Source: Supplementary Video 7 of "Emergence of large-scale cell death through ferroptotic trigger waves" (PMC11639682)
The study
The authors treat cultured human retinal pigment epithelial (RPE-1) cells with erastin, which blocks cystine uptake and puts cells under ferroptotic stress (ferroptosis is an iron- and lipid-peroxidation-dependent cell death). They use local blue light to set where and when death starts, film the cell layer, and test how iron and other regulators of reactive oxygen species affect it.

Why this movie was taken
It is the iron-supplement test. Cells carry a far-red nuclear dye (siR-DNA; cyan to white), which brightens when a cell dies. The red circle marks the area exposed to blue light (standard protocol: 432 nm, 8 h after erastin). Ferric citrate (FC, 250 µM), a source of free iron, was added 15 h after the light; the label "+FC" refers to this. Outlines drawn on the image mark the border of the dead area at specific time points; the yellow one marks the time of FC addition. Single panel with a clock in hours; images in this assay were generally tiled and taken hourly with a ×10 objective. Scale bar 400 µm according to the video caption.

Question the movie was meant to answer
Does adding iron partway through change cell death in the layer, in space or in time, and if so how?

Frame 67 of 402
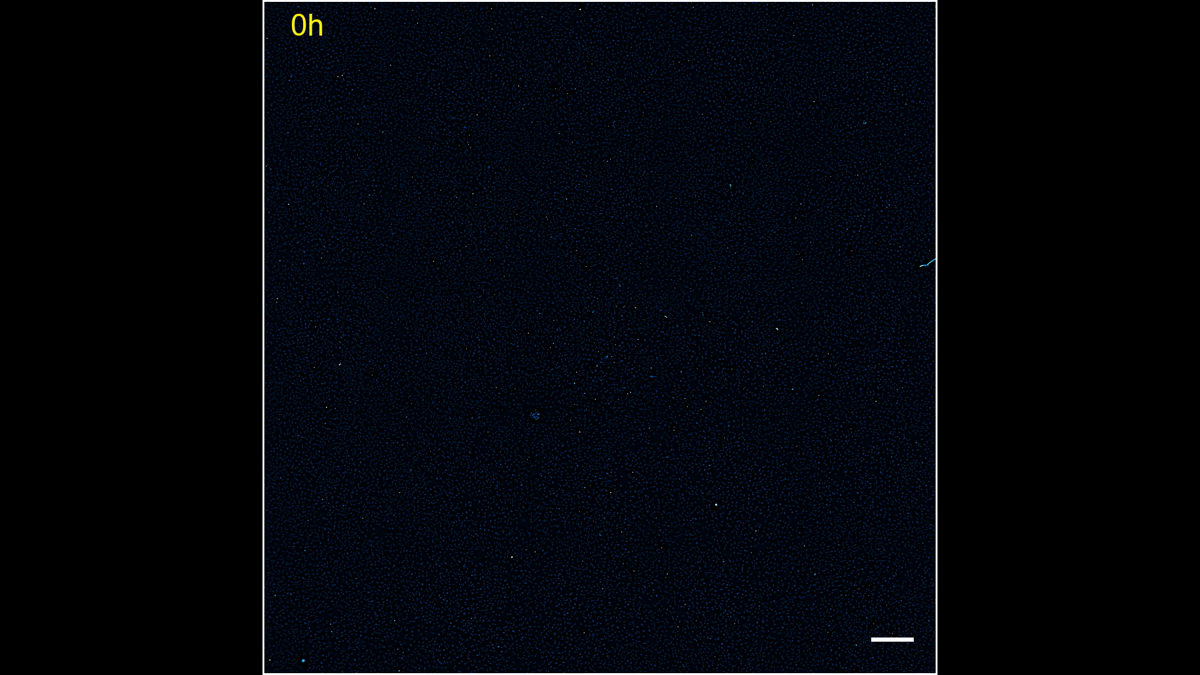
RPE-1 cells form a crowded, adherent layer here, and erastin has cut off their cystine supply. Cells normally turn cystine into cysteine and then glutathione, which the enzyme GPX4 uses to detoxify lipid peroxides in membranes. As glutathione runs down, iron can drive Fenton chemistry and lipid peroxidation can feed itself until the membrane fails. Blue light should tip a local patch over that threshold, probably by generating reactive oxygen species. The experiment then asks whether death stays in that patch or passes to stressed neighbours, and whether free iron from ferric citrate, added later, changes how far or how fast it goes.

At 0 h the layer is still essentially intact: almost every nucleus holds only dim siR-DNA signal, and nuclei are evenly packed with no cleared zone or death front. Isolated bright nuclei, perhaps slightly more frequent near the middle, fit sporadic background death, although one frame cannot separate these from dividing cells with condensed chromatin or from debris. Erastin alone has therefore not killed the population by this point. The cells are probably sensitized, but siR-DNA reports death rather than glutathione, iron or lipid peroxides, so that hidden stress cannot be read here.

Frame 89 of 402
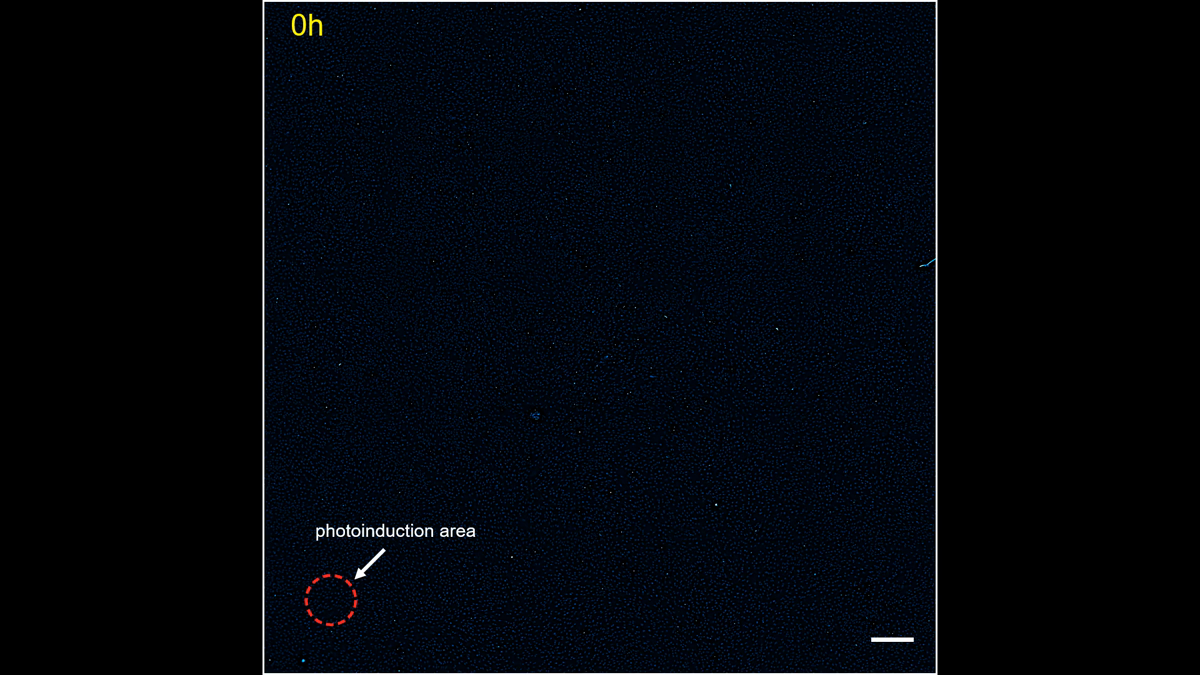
The cell layer has not changed: the clock still reads 0 h and the same nuclei stay dim or bright, so this is one time point held on screen, and the persistence of the bright nuclei says nothing more about whether they are dead.

What is new is where the light is aimed. The photoinduction area is a patch roughly 480 µm across, near one corner of a field more than 6 mm wide. Its nuclei are as dim and as evenly packed as those around it, so the targeted cells show no head start in death. If they die first, light on top of erastin stress is the likely cause. Most of the layer lies outside the circle, so later death far beyond it could not come from direct exposure alone. It would point to spread between cells or to independent death from erastin, and an ordered front moving outward would favour spread.

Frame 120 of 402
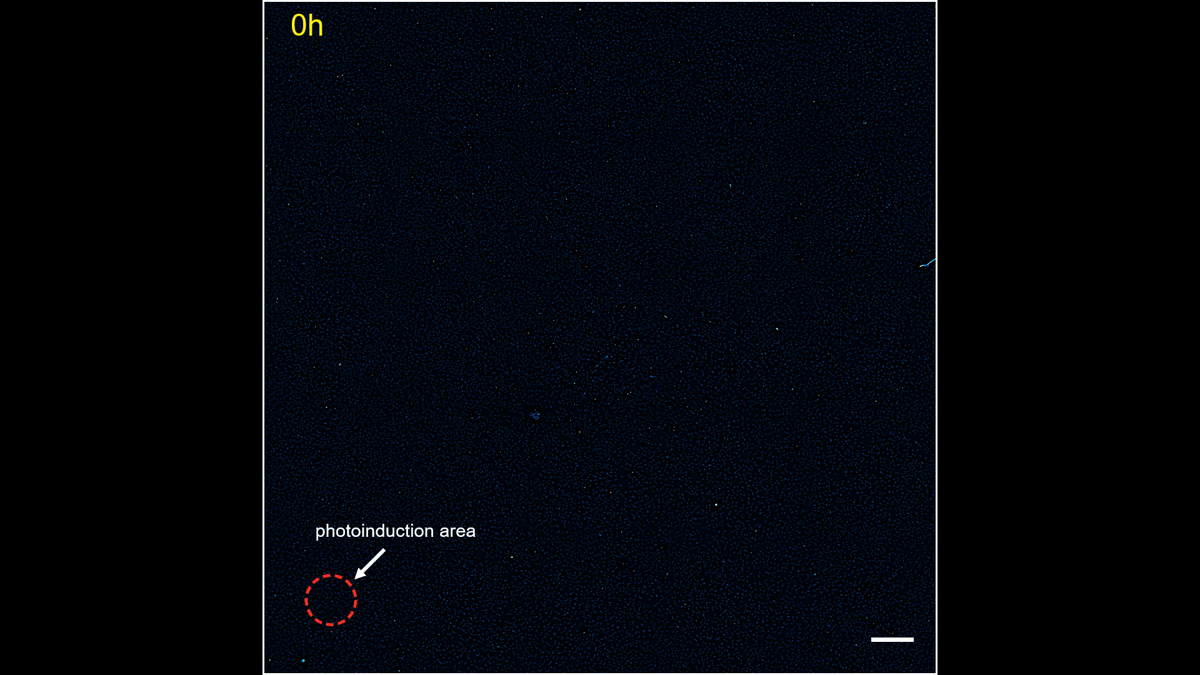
The cell layer has not changed, and no biological time has passed: the clock still reads 0 h, and the same nuclei, inside and outside the photoinduction area, keep the same siR-DNA signal. This is still the held starting image, so the lack of new death says nothing about how well the cells resist erastin or how long the light-exposed cells take to die. It stands only as the baseline: a continuous layer of dim nuclei with a few scattered bright ones, against which any later brightening in or beyond the illuminated patch can be judged.

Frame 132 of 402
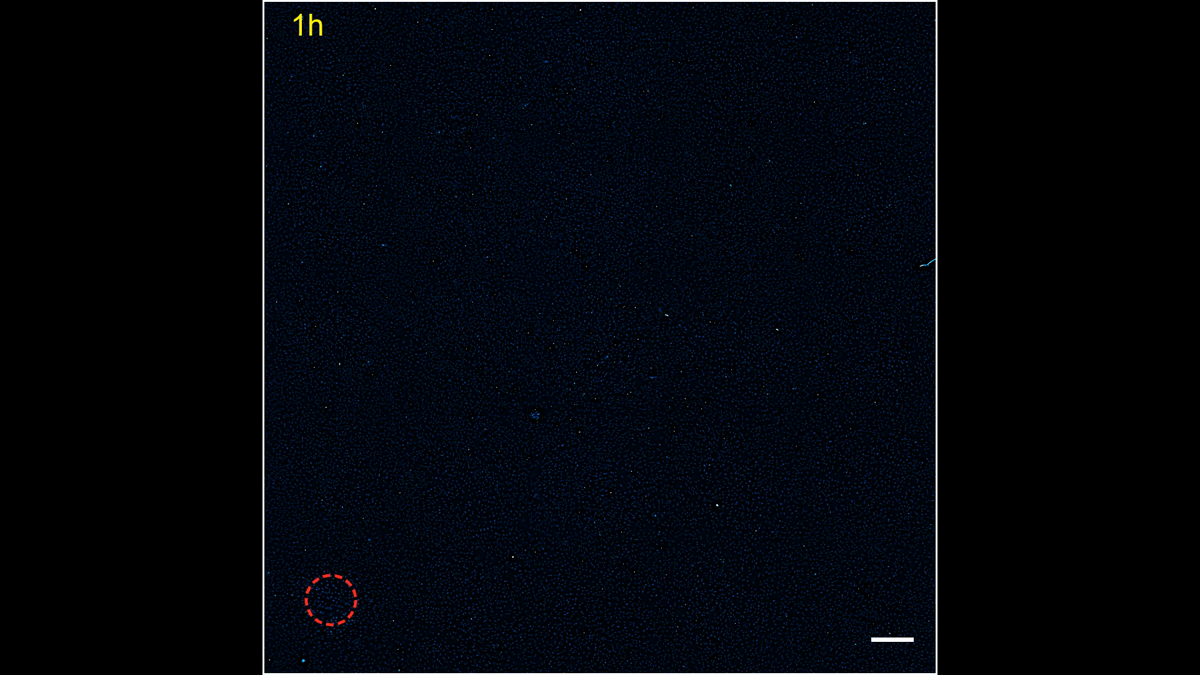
The light-exposed cells are already responding an hour into the recording, although they have not yet reached the strong signal of dead cells. The clock now reads 1 h, and nuclei inside the photoinduction area have gained roughly 40% in siR-DNA signal, with a smaller gain just outside the circle. Nuclei elsewhere keep their 0 h signal, so a shift across the whole image or general dye uptake cannot explain the rise. It fits an early stress response or leakiness in the lit cells that lets more dye reach their DNA. No cluster of fully bright nuclei has formed and no front leaves the circle.

A delay before full labelling would make sense if light starts oxidation that must still exhaust the remaining glutathione and GPX4 defence before membranes fail; this movie cannot show that chemistry.

With real time elapsed, the scattered bright nuclei can be sorted a little. Most stay in place, fitting dead cells or debris, while others fade or newly appear, as brief mitotic condensation would. They remain scattered, so background death is not yet organised.

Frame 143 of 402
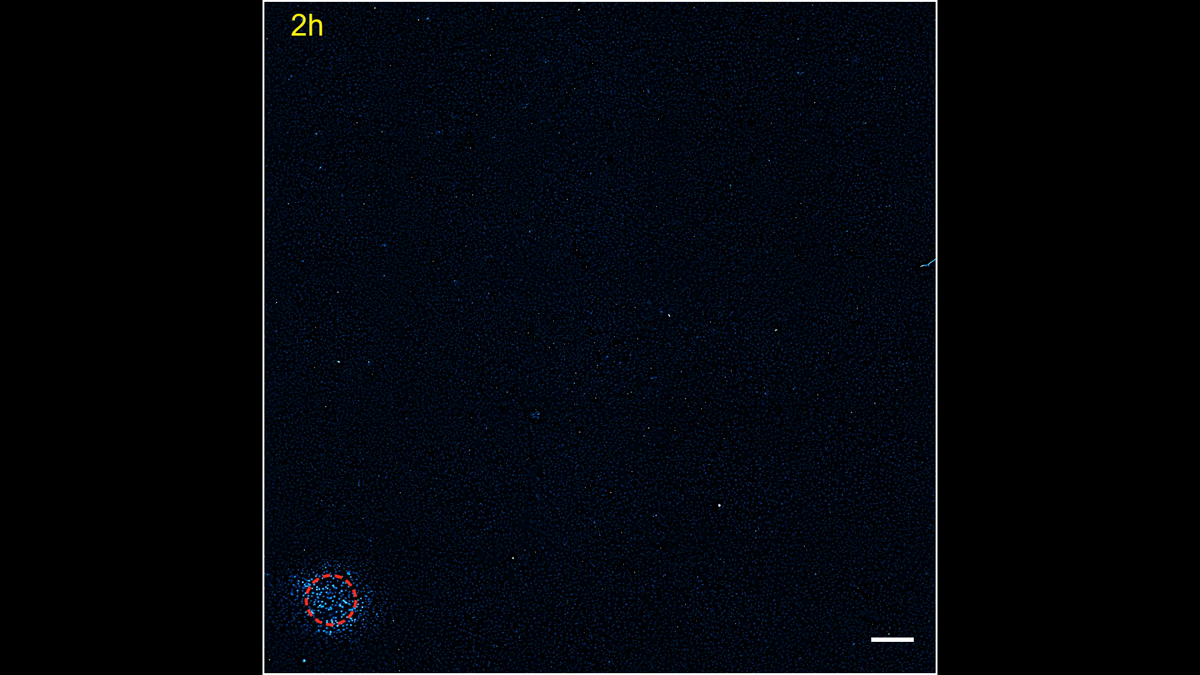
The light-exposed cells have now begun to die, together and within a single hour: between 1 h and 2 h, many nuclei across the photoinduction area switched from dim to strong siR-DNA signal, while the rest of the layer kept only its scattered bright nuclei. This local onset ties death to light on top of erastin stress, and makes the faint brightening at 1 h more likely to have been an early response. Such a sharp change fits a threshold, with lipid peroxidation probably outrunning the remaining GPX4 defence in many cells at once.

Cells outside the circle are also affected. Brightened nuclei reach roughly 200 µm past its edge, becoming dimmer and sparser outward, so nearby cells are probably at an earlier stage or only partly affected. This could be the first spread to neighbours, but stray light around the target could give the same gradient. Continued advance into unexposed cells would separate the two. Iron has not yet been added.

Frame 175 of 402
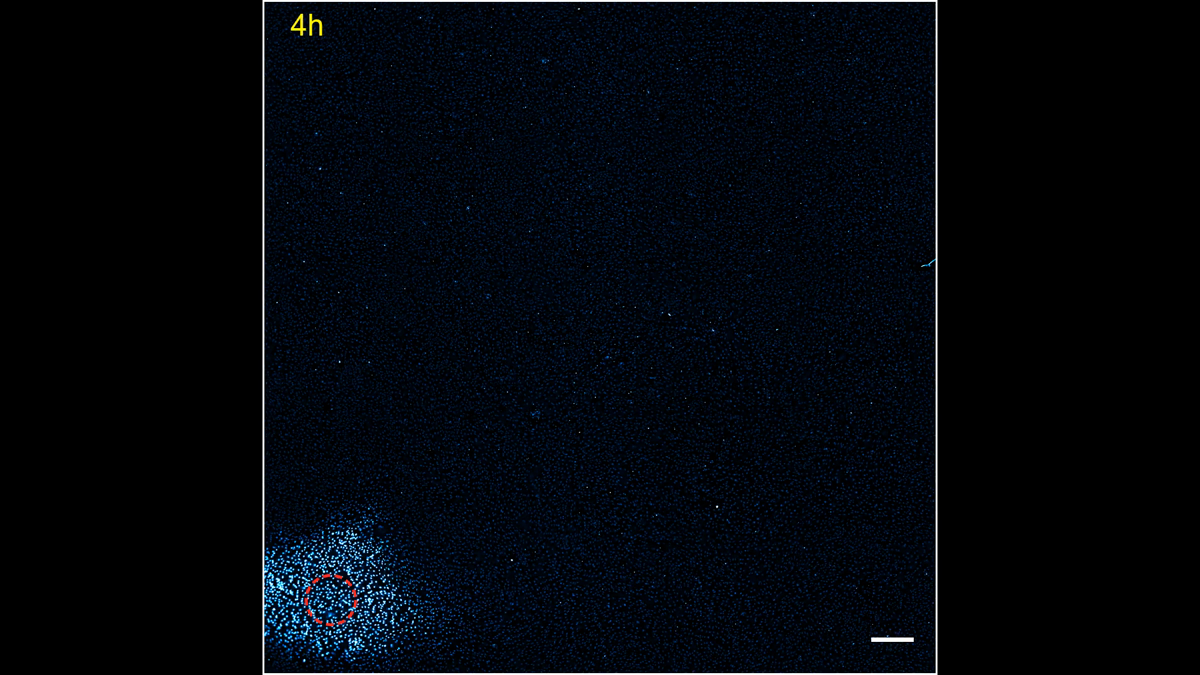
Death is now moving out of the light-exposed patch into cells that were never targeted. Strong siR-DNA signal spreads to more distant nuclei at 3 h and again at 4 h, while the cells reached first stay labelled, so the dead area grows as a continuous sheet. Its leading zone advances very roughly 200-300 µm per hour, or several cell widths, and now lies well beyond the earlier halo. That favours spread between cells over stray light, though light falling off with distance could still produce staggered delays. The distant layer keeps only scattered bright nuclei, which argues against general erastin death.

Dying cells probably pass on an oxidative signal, and sensitised neighbours cross their own threshold and renew it. Simple diffusion from the patch would be expected to slow, but two hourly steps cannot test this. The graded, lobed border suggests cells at different stages and perhaps uneven sensitivity. This spread began without added iron, setting the baseline for ferric citrate.

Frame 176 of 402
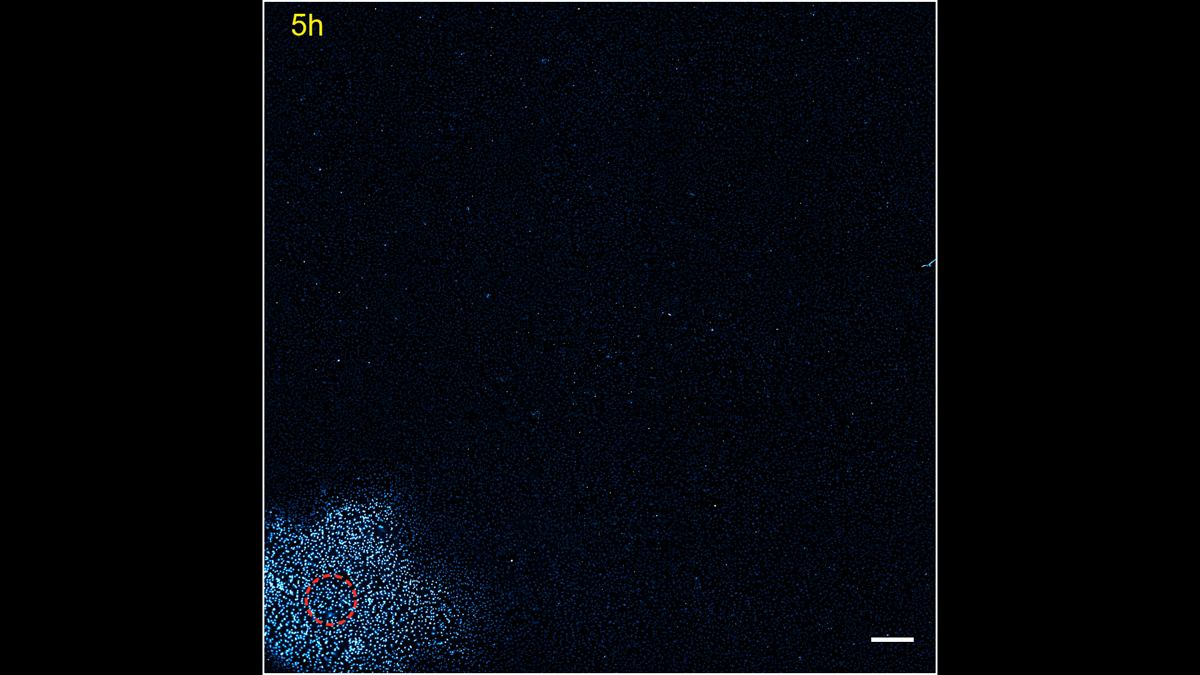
Death keeps passing outward into untargeted cells, with no sign of slowing. Between 4 h and 5 h, the zone of strongly siR-DNA-labelled nuclei advances roughly 250-400 µm, similar to or slightly faster than the earlier steps. A signal diffusing only from the illuminated patch should weaken with distance, so this fits each newly oxidised group of cells renewing it for the next, though a few hours is too short to prove a constant-speed wave.

The faint nuclei that bordered the dead sheet at 4 h are now mostly bright, and a new faint fringe has formed beyond them. That dim band therefore probably marks cells already failing, within about an hour of full labelling. The front advances farther along the layer beside the patch than above it, and its lobed edge persists, which suggests uneven sensitivity or coupling. Cells farther away still show only scattered bright nuclei. All of this precedes the added iron.

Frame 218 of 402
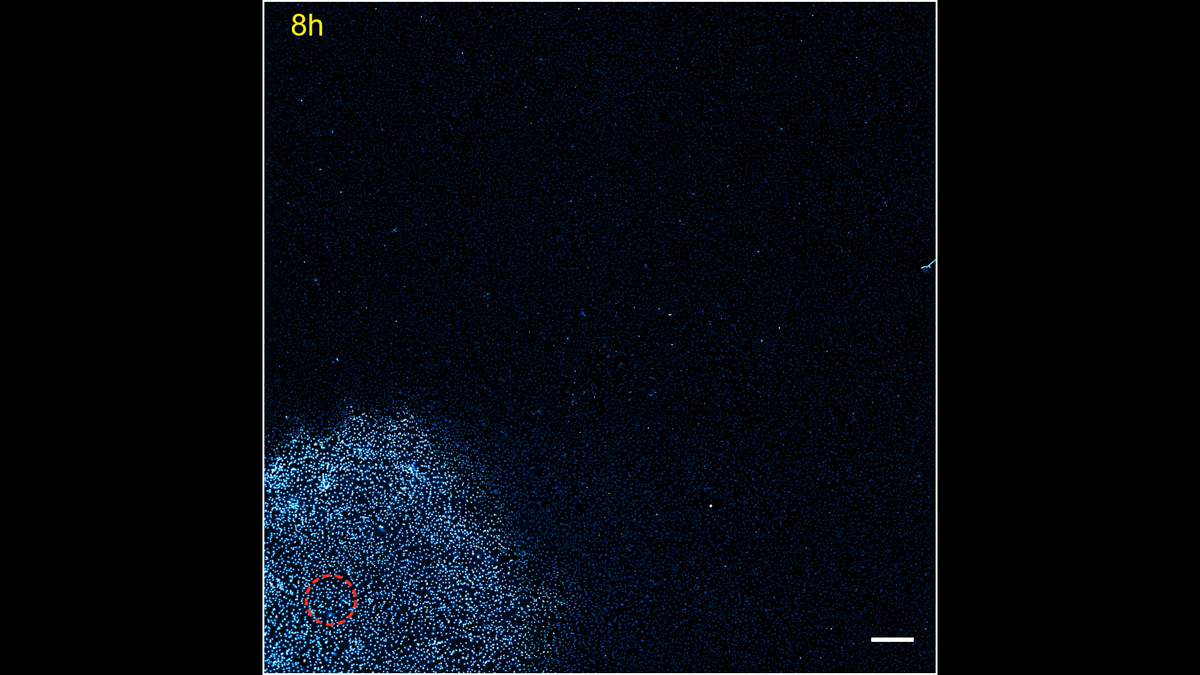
Death continues to spread through untargeted cells as a self-renewing wave. Between 5 h and 8 h, strong siR-DNA labelling advances about 0.8-1 mm both above and beside the patch, averaging roughly 250-330 µm per hour. Individual hourly steps vary, but there is no steady slowing, even though the front is now about 2 mm from the light. That further weakens stray light or diffusion from the patch alone as explanations: newly oxidised cells probably keep triggering the next ones, most likely through an oxidative signal.

The notch between the two leading lobes has largely filled in, as expected if dying cells on both sides stress the cells between them. A dim, broader fringe of nuclei lies ahead of the front on this side, probably cells already weakening.

Some dead nuclei gather into small clusters behind the upper edge from 6 h, possibly because the dying sheet contracts locally. Distant cells still show only scattered bright nuclei. No ferric citrate has been added yet.

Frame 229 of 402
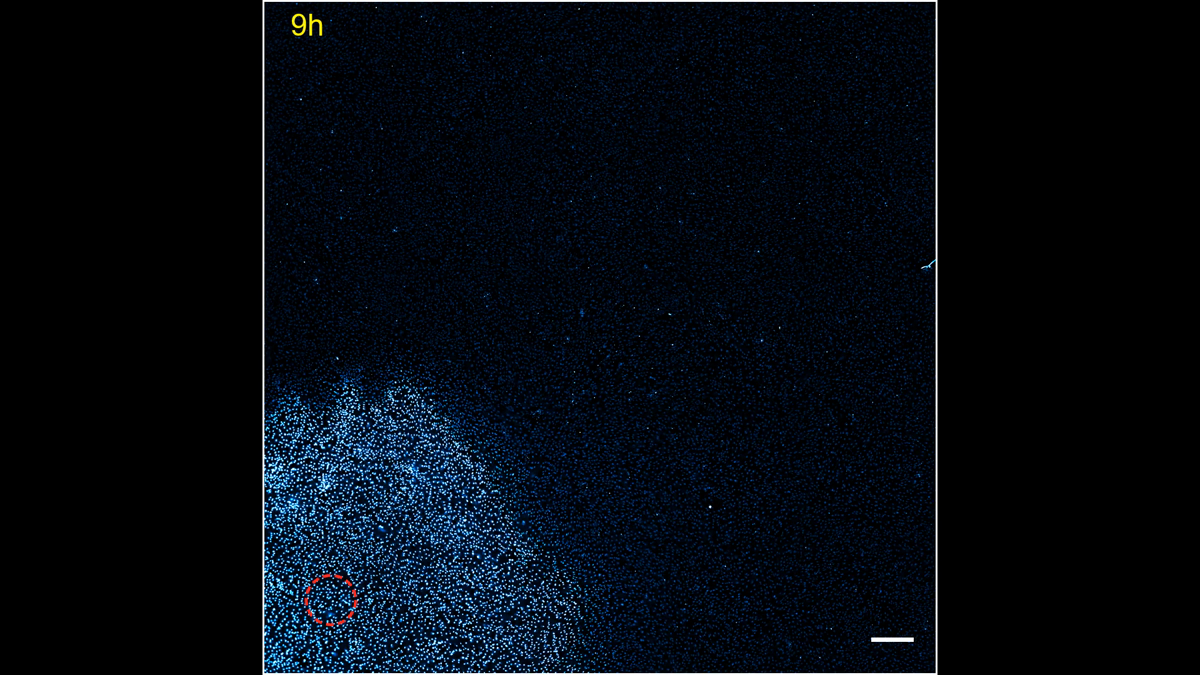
The death wave renews itself for another hour without losing pace: between 8 h and 9 h, strong siR-DNA labelling advances roughly 250-350 µm at the leading points above the patch and a similar distance beside it, though less along parts of the diagonal flank between. With the front now slightly more than 2 mm from the light, cells far from the target still pass on death about as fast as those near it, which supports relay over diffusion from one source.

The upper front has become more uneven. Dying cells reach ahead in three lobes, while dim nuclei lag in narrow gaps between them. The earlier notch filled in, but new ones have formed, so cells in these gaps probably resist longer or receive a weaker oxidative signal; local differences in density, iron or remaining glutathione could contribute, but none is measured here. The diagonal flank is smoother, with a broad fringe of faintly labelled nuclei. Distant cells remain mostly dim, and this is still the pre-iron baseline.

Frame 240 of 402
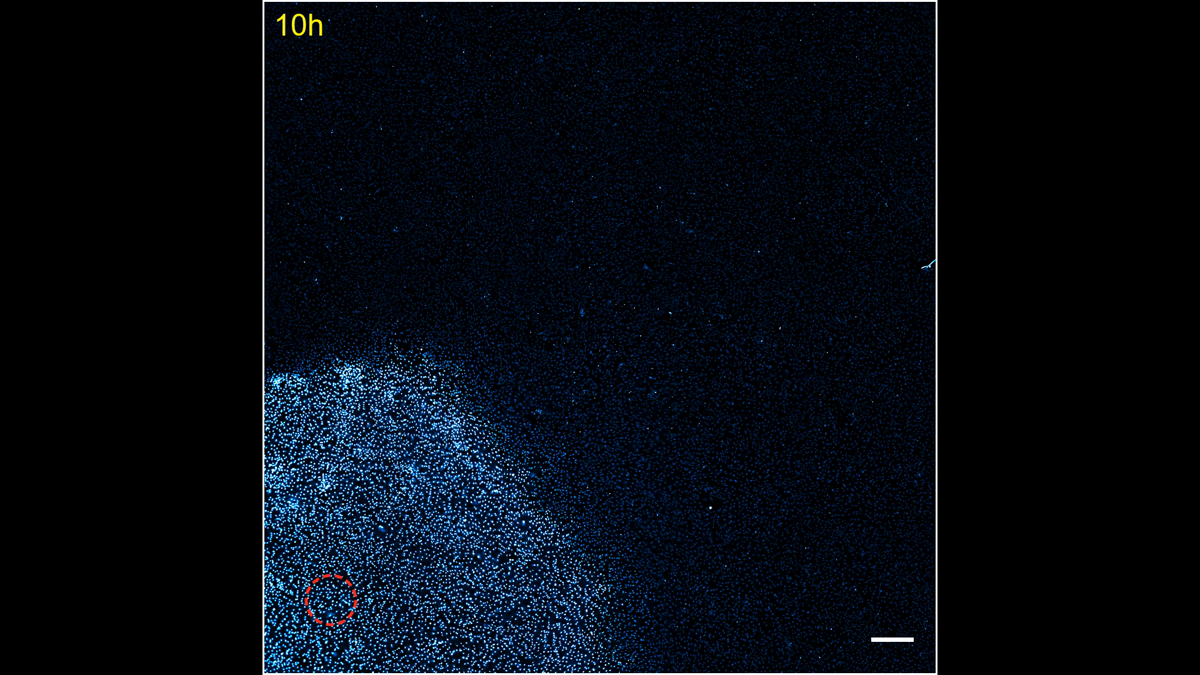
The death wave advances unevenly this hour: it keeps its pace on the flank beside the patch but gains somewhat less at most of the foremost points above it. Between 9 h and 10 h, strong siR-DNA labelling moves roughly 250-400 µm into the diagonal flank and along the layer beside the patch, against about 170-260 µm at most of the upper lobe tips.

The gaps between those lobes have largely filled, gaining up to about 400 µm, so cells there were delayed rather than protected. Their dying neighbours on both sides probably supplied enough oxidative signal to push them over threshold. Repeated gap formation and filling fits a relay through cells of uneven sensitivity.

The slower upper tips could be hourly variation or a more resistant region; one step cannot show that the wave is stopping. Nuclei also crowd into bright clusters along that edge, so local contraction of dying cells may pull the visible border back and hide some advance. Slowing here cannot be due to ferric citrate, which has not been added.

